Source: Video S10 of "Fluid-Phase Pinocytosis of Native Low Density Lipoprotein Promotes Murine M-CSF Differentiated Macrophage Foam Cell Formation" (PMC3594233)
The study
The authors grow macrophages from mouse bone marrow with the growth factor M-CSF and use inhibitors and mutant mice to ask how the cells take up LDL. One route they examine is macropinocytosis, in which membrane ruffles fuse with the plasma membrane and enclose fluid in large vacuoles called macropinosomes.

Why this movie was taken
It is one of a set (Videos S9 to S14) comparing drug vehicle with five inhibitors. Here wild-type macrophages were pretreated for 30 min with dynasore, an inhibitor of the GTPase dynamin, without serum or M-CSF, then given fresh serum-free medium with M-CSF (50 ng/ml) and 80 µM dynasore. Filming took place during this second treatment. Single panel, phase contrast, 20X objective, 37°C, no fluorescent marker. One image every 10 s for 30 min (180 images; the file repeats frames). No clock or scale bar in the frames. The vehicle control is a separate movie.

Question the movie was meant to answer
What do the macrophages do, in ruffling, vacuoles and shape, when M-CSF is supplied in the presence of dynasore?

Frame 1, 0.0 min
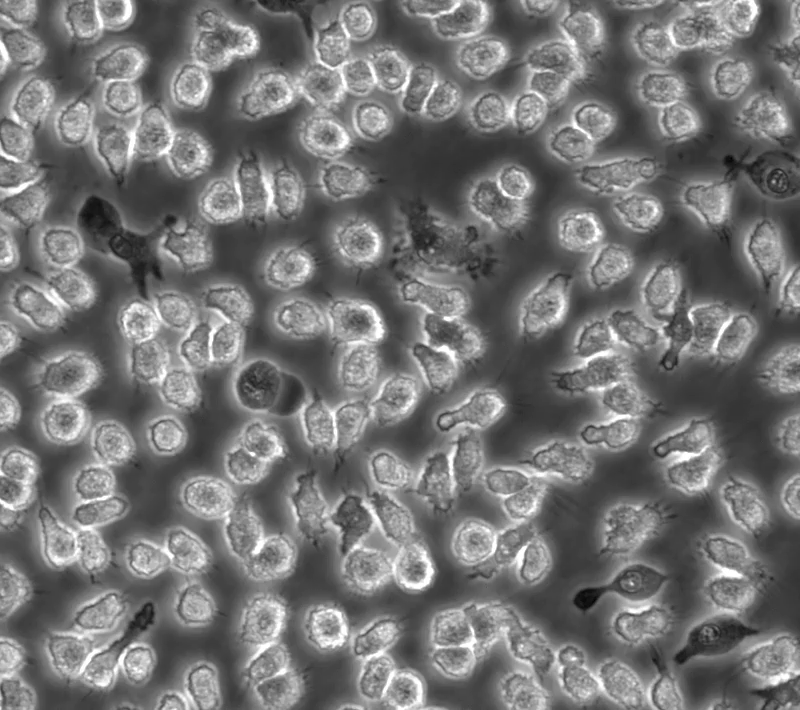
These are mouse macrophages grown from bone marrow, which depend on M-CSF. When M-CSF binds its receptor tyrosine kinase, macrophages typically activate PI3-kinase and Rac-family GTPases, polymerise actin under the membrane and throw up ruffles. Some ruffles fold back and fuse, trapping medium, and any LDL in it, in macropinosomes that then shrink or merge inward. Dynamin is best known elsewhere, pinching off clathrin-coated and other small vesicles, and it also influences actin. The movie therefore asks whether ruffling and vacuole formation survive when dynasore blocks dynamin, bearing in mind that dynasore has known dynamin-independent effects on ruffling and membrane cholesterol (PMC4396812).

At the start most macrophages are compact and thick, round to oval with bright phase halos and granular cytoplasm. Many bear short spikes, probably filopodia or retraction fibres left as the margin pulled in, and few show broad lamellae. Large phase-lucent macropinosomes are not evident in most cells. A minority are phase-dark and flattened or drawn out, some with visible nuclei, one large cell lies thin and ragged, and one swollen, dark sphere with an attached bleb is probably dying. Loss of M-CSF alone is a poor explanation for the compact shape: in the same study's withdrawal movie the starved macrophages stay flat and elongated, and vehicle-treated cells begin well spread. The 30 min of dynasore before filming probably rounded these cells, though the cultures also differ. A single frame cannot show whether the fresh M-CSF has begun to act.

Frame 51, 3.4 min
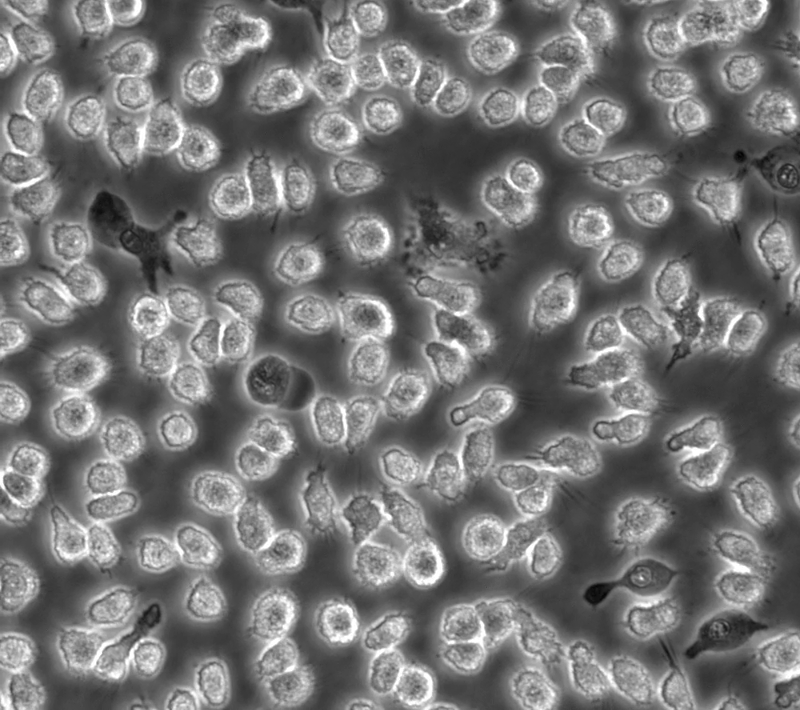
The macrophages remain compact over these first minutes, adjusting their margins without spreading. Individual cells shorten or lose some spikes: one beside the swollen, dying sphere goes from a spiky outline to a smooth oval, and a few drawn-out corners pull in. Elsewhere fine spikes persist or extend, so actin at the edge is still being remodelled, probably by local retraction and turnover of thin protrusions. Two small phase-dark cells wedged among neighbours go different ways. One, in a row of brighter cells, sends a thin tail out from its foot. The other, in a cluster below and to the side of the dying sphere, pales as its pointed corner draws in, so it is probably thickening.

No broad ruffles sweep across the cells, and no clear population of phase-lucent macropinosomes appears. In other macrophage work M-CSF can trigger ruffling within minutes, so its absence here fits a dynasore block between receptor signalling and organised actin protrusion. Slow delivery of M-CSF or an off-target drug effect remains possible, and small, brief ruffles could be missed. The swollen sphere and the large drawn-out dark cells barely change, suggesting they are largely inactive. The shared displacement of all cells is stage drift, not migration.

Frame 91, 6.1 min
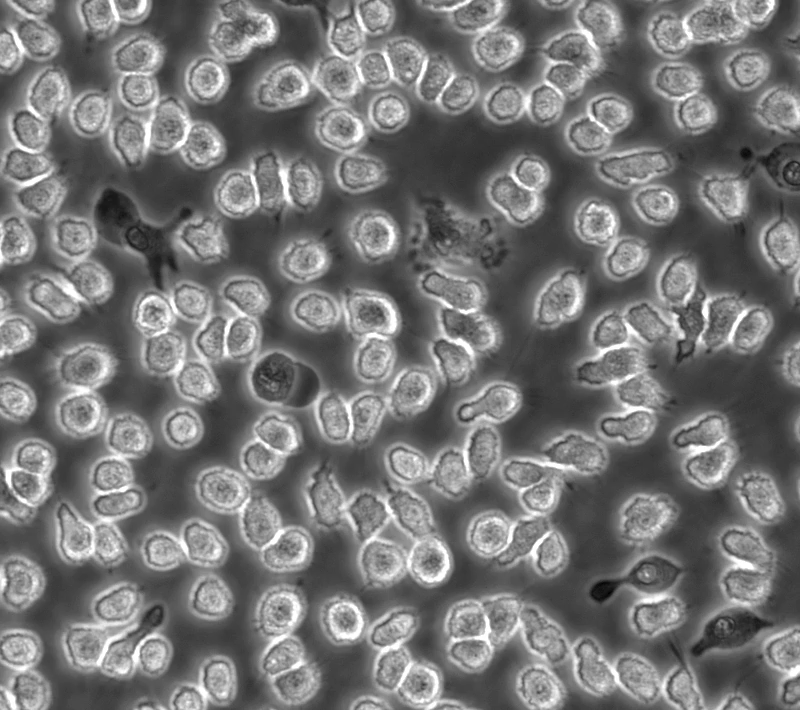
The macrophages are losing their spikes and rounding off their margins, so the smoothing seen earlier in single cells is now spread across much of the population. Near the dying sphere, several cells that had serrated edges now have smooth oval outlines with a clear rim, a change that builds gradually. Actin in the short protrusions is probably being disassembled and the membrane drawn back, or thin membrane is filling in between the spikes. The second would be a weak M-CSF response, but a small focus shift could exaggerate the smoothness. Some cells keep fine radial fibres, so adhesion remains. The dark, jagged cell in the row shortens the tail it had just sent out, so that protrusion was short-lived, and the dark cell in the cluster goes on paling.

The cells remain compact, without sustained broad ruffles or a recognisable wave of phase-lucent macropinosomes. Edge remodelling without organised ruffling makes general paralysis of the cortex less likely, but cannot tell dynamin inhibition from dynasore's other effects.

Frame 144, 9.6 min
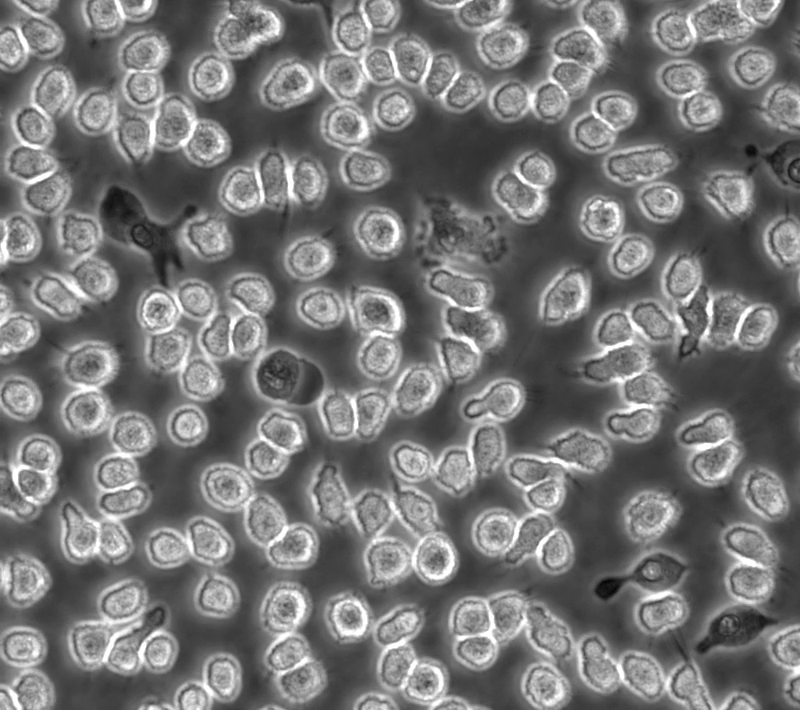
The macrophages continue to smooth their borders but still do not build broad ruffles. Below the dying sphere, an oval cell and its neighbours gradually replace finely serrated edges with continuous outlines and a narrow, granule-poor rim around the cytoplasm. Because the cells do not shrink noticeably as their spikes disappear, thin cortex or membrane filling in between spikes now seems at least as likely as simple retraction. This could be a weak, flat actin response to M-CSF, although focus may sharpen the rim.

The two small dark cells now differ clearly. The one in the cluster has become pale with a much smoother edge, probably by pulling in its margin and thickening. The one in the row stays dark and jagged: its tail shortens to a blunt foot, then a thin fibre extends from that foot again within about two minutes. Fine fibres persist on other cells, so some adhesions remain.

No clear population of phase-lucent macropinosomes appears. M-CSF often provokes ruffling within this time in other macrophage studies, so a simple delay is becoming less likely. Dynamin inhibition and off-target effects of dynasore both remain possible.

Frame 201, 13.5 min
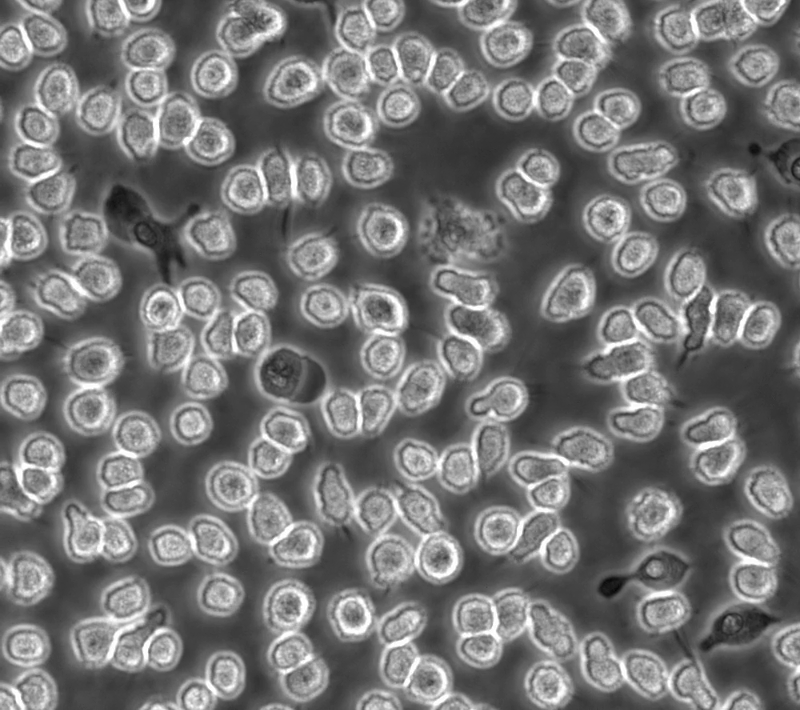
The macrophages keep tidying their margins in place, and the smoothing now reaches cells that had been most irregular. The large flat, ragged cell above a stack of neighbours starts to gather itself: its outlying phase-dark patches fade or join the body and its margin becomes paler and thicker, which suggests that a thin, spread sheet is contracting. A serrated, elongated cell below and to the side of the dying sphere gradually becomes a smoother, tapered oval. The dark cell wedged in a row of brighter ones loses its jagged bumps and becomes a slimmer spindle with a thin tail. The dark tip of another squeezed cell shortens and pales, and one cell's knob broadens where it joins the body. Because neighbouring cells change differently, focus alone is an unlikely cause. Local actin turnover and cortical tension are probably drawing in corners while thin membrane fills the gaps.

Fine fibres still anchor some cells, and none moves away from its neighbours. Recognisable broad ruffles and an accumulating set of phase-lucent macropinosomes are still missing. The cells therefore retain edge dynamics without visibly organising them into large-scale fluid uptake. That agrees with inhibition by dynasore, but cannot identify dynamin as the target.

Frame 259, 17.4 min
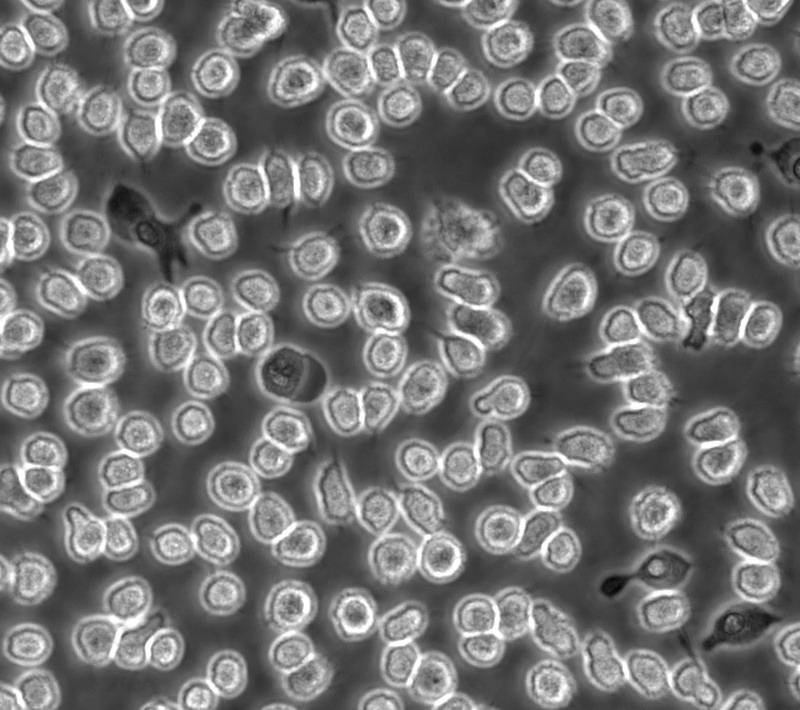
The macrophages still rework their edges locally, and the most active ones now pull in their tails or margins. The large ragged cell changes most: its phase-dark, spread body gives way to a paler, thicker mound and most of its outlying patches are gone, so it is rounding up rather than spreading under M-CSF. The dark cell wedged in the row of brighter neighbours draws up its thin tail over about two to three minutes. The tip then spreads into a short, blunt, irregular foot, so the slim spindle noted earlier was only a passing shape. Adhesion at the tip was probably released and the tail contracted by actomyosin, with some local protrusion widening the foot. The lobed cell keeps its knob, but the notch at its base becomes shallower.

Smoothing is not one-way: the elongated cell below the dying sphere sharpens one end into a point, and another cell shows longer fine fibres, so thin protrusions can still grow or be exposed by retraction.

Most cells hold their oval shapes and positions, with no clear broad ruffles or phase-lucent macropinosomes. Since contraction and small protrusions continue, the missing response looks more like failure to organise large ruffles than general inactivity, though this cannot identify dynamin as the cause.

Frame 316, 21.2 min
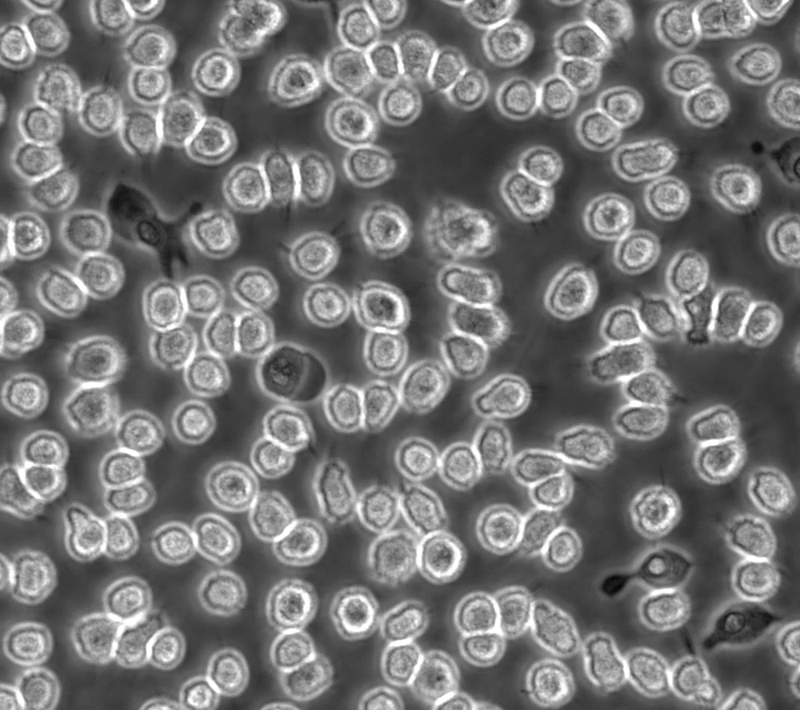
The macrophages continue to round up locally, and several of the points and notches noted earlier are disappearing. The large ragged cell thickens further: a bright, refractile edge has formed on one side and the other side is still frayed. The elongated cell below the dying sphere gradually draws in the sharp end it had formed and becomes a blunter oval, so that point was a passing protrusion or retraction tip, not the start of polarised spreading. The lobed cell fills the notch beside its knob and becomes pear-shaped, while a cell in the stack nearby loses its pointed corner. Cortical tension probably pulls these corners in, with thin membrane filling the hollows.

The dark cell wedged in its row narrows its irregular foot to a compact dark tip as its body pales, probably because it is thickening. Its neighbour, by contrast, becomes more angular. Two round cells, one toward the edge of the field and one in the cluster below the sphere, go against the trend: they turn greyer with a less crisp border, as if beginning to flatten or lose refractility. Remodelling still runs both ways.

No broad ruffles or accumulating phase-lucent macropinosomes are evident after 21 minutes with M-CSF. A merely delayed response is now less likely, although this movie alone cannot assign the block to dynasore, let alone dynamin.

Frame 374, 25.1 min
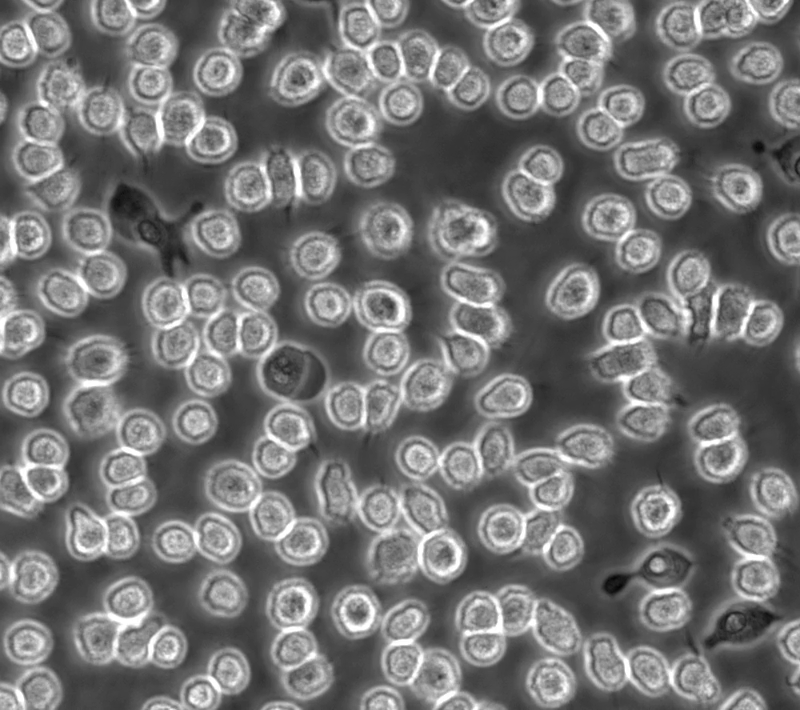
The macrophages now move in two directions, still without a large ruffling response. Most stay contracted and smooth, and the large ragged cell completes its rounding: it is now a compact, thick mound with a continuous border and a bright rim. The dark cell wedged in its row keeps its compact foot for most of the interval, then near the end the foot narrows and pales to a small tip trailing faint fibres. Partial release of that adhesion with actomyosin contraction probably drew it in. The angular neighbour becomes a smoother oval, so its earlier corners were transient, and the pear-shaped cell loses the last of its notch.

A few round cells do the opposite. The greying cell toward the edge of the field and the one in the cluster lose more of their bright rims and become frayed, and the oval cell below the sphere and a round cell beside the ragged one also begin to dim. They may be flattening, as a late and weak spreading response, or losing refractility through damage; phase contrast alone cannot say. Another cell, beside the dying sphere, shows fine basal fibres, and one in the stack regains a pointed corner.

Actin and adhesions therefore remain dynamic at 25 minutes, yet no clear broad ruffles or accumulating phase-lucent macropinosomes appear. This strengthens the case for persistent suppression over delay, but not for dynamin as the target.

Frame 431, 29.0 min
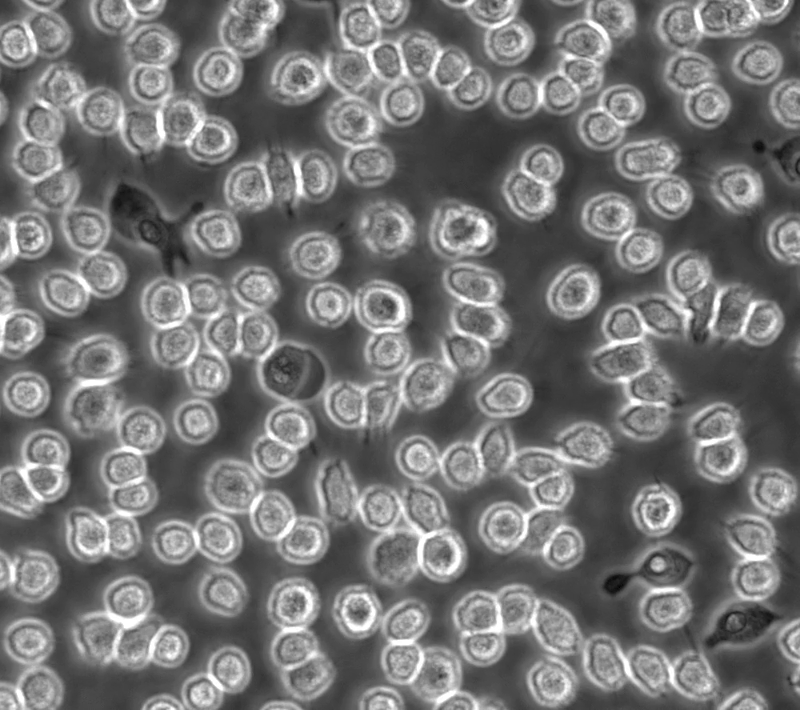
The macrophages end the half hour still reshaping locally, without the coordinated ruffling that M-CSF often provokes in other macrophage studies. The dark cell wedged in its row tapers and darkens its foot again, and its neighbour regains an angular corner, so the foot's narrowing and the neighbour's smooth outline were both temporary. Elsewhere, a pear-shaped cell gradually pulls in its point and rounds up, and another loses its short tail. The oval cell below the sphere looks flatter and paler, the cluster cell darkens further, and the round cell beside the now compact ragged one grows small lobes around its edge. Late flattening or loss of refractility therefore continues in this minority. Beside the dying sphere one cell shows more fine basal fibres, while the elongated cell evens out its waist and sharpens at one end.

Actomyosin contraction, adhesion turnover and small protrusions probably continue together, with no migration and no spreading across most of the population. Recognisable broad ruffles and accumulating phase-lucent macropinosomes remain absent at 29 minutes. This fits sustained suppression of macropinocytosis under dynasore: vehicle-treated macrophages in the same series are spread, constantly remodelling and full of phase-lucent vacuoles. Attributing the block to dynamin needs more specific tests. Small vesicles could escape detection.

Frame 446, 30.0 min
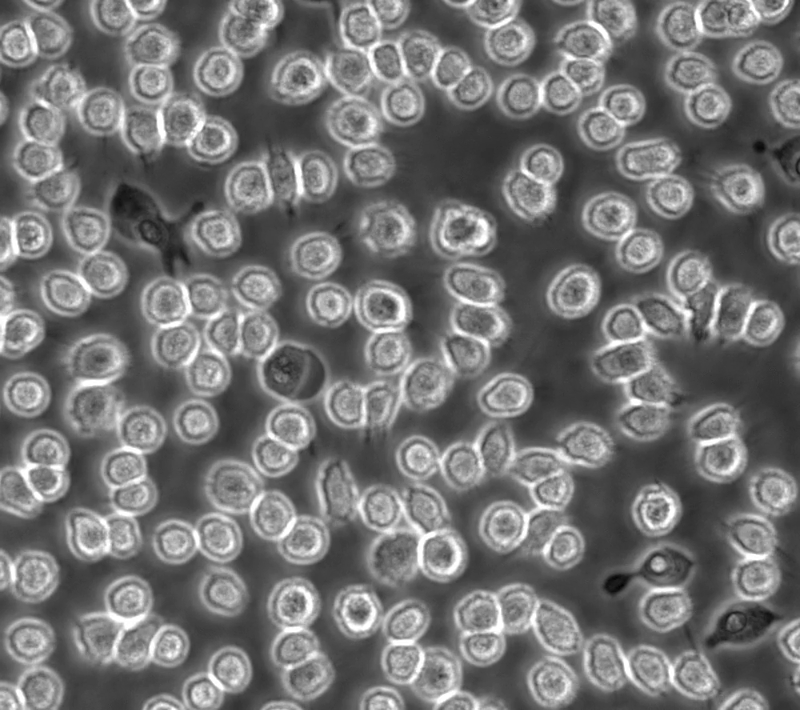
The macrophages show no clear new response in this last minute. They hold their compact shapes and neighbours, the few greyer, flatter cells keep their frayed edges, and the wedged dark cell keeps its tapered foot. The fine fibres on other cells also persist, so their attachments probably remain in place. Small differences along a few serrated borders are too slight to count as new protrusion or retraction. The slow remodelling of earlier intervals is therefore barely detectable over a minute, which does not mean it has stopped.

One flattened dark cell with a bulb-tipped process contains a bright, round body. This is almost certainly its nucleus: at the start the same body had a clear envelope and a bright nucleolus-like spot, and it has since become uniformly phase-lucent. It is not a macropinosome, and the change suggests a dead or dying cell.

By 30 minutes, M-CSF has produced no recognisable broad ruffling or build-up of phase-lucent macropinosomes here, although local edge and shape changes continued. Vehicle-treated cells in the same series are spread and vacuole-rich, so dynasore probably suppresses the organised ruffling needed for large-scale fluid uptake, not all cell dynamics. Dynamin-specific tests must identify its target. LDL uptake itself was not measured here.

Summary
M-CSF receptor signalling normally drives Rac-dependent actin ruffling in macrophages, and closing ruffles trap fluid in macropinosomes. Here, with dynasore present, most macrophages became rounder instead. At 0 min they were already compact, but many were spiky, angular or drawn out. By 6.1 min spikes were fewer, and by 17.4 min most cells were smooth ovals with a narrow granule-poor rim. Tails and corners were pulled in, probably by actomyosin contraction as adhesions released, while thin membrane may have filled gaps between spikes. The clearest case was a large flat, ragged cell: still spread at 9.6 min, it gathered itself from about 13 min and was compact and thick by 25.1 min.

From 17.4 to 30.0 min most cells nearly reached a plateau. The wedged dark cell narrowed and regrew its foot, and fine basal fibres persisted or appeared. A few round cells went the other way from about 17 to 21 min, turning greyer and frayed, by late flattening or loss of refractility. Slight focus change may exaggerate smoothing, but cannot explain retracted tails or neighbours changing in opposite directions. No sustained ruffling or vacuole build-up appeared.

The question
The movie answers this descriptively. With M-CSF and dynasore, macrophages showed no recognisable broad ruffles and no accumulating phase-lucent macropinosomes. They rounded, smoothed and stayed in place. The frames at 0.0, 6.1 and 17.4 min show the shape change; those at 25.1 and 30.0 min show that no large delayed response emerged. In the companion vehicle movie the cells are spread, rich in phase-lucent vacuoles, and change about five times as much per minute, relative to image contrast. The difference therefore fits inhibition by dynasore, although each condition is one field and the cultures differ in density and shape. It does not show that dynamin is the target: in dynamin triple-knockout fibroblasts ruffling persists, yet dynasore still blocks it (PMC4396812). Small ruffles or vacuoles could be missed at 20X, and LDL uptake was not measured.

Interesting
1. The macrophages were compact at the first frame and rounded further while M-CSF was present. M-CSF-starved cells and cells given a dynamin inhibitory peptide, in companion movies, stay flat, elongated or branched. The rounding is fairly certain; a dynamin-independent effect of dynasore on actin, adhesion or membrane cholesterol is a reasonable guess. Test dynasore on dynamin-knockout macrophages, with and without a ROCK or myosin inhibitor, imaging paxillin and actin, then wash the drug out.

2. A few flattened, phase-dark cells with processes kept their shape while the ragged flat cell rounded up. In one, the nucleus lost its visible nucleolus-like spot and became uniformly phase-lucent, so it is probably dead. The stability and nuclear change are clear; the cause is a guess, and other dark cells could be a different differentiation state. Test with viability dye, F4/80 and CD11c staining, and M-CSF receptor labelling.

3. Some round cells greyed and frayed late while others stayed bright. This could be escape from the block, with weak spreading, or early damage. The change is clear and its meaning is not. Test with propidium iodide and a membrane dye, filming for longer. The swollen sphere and its bleb also came to share a rounder outline as the notch between them filled, without clear growth in overall size, so redistribution of fluid is more likely than bleb expansion.

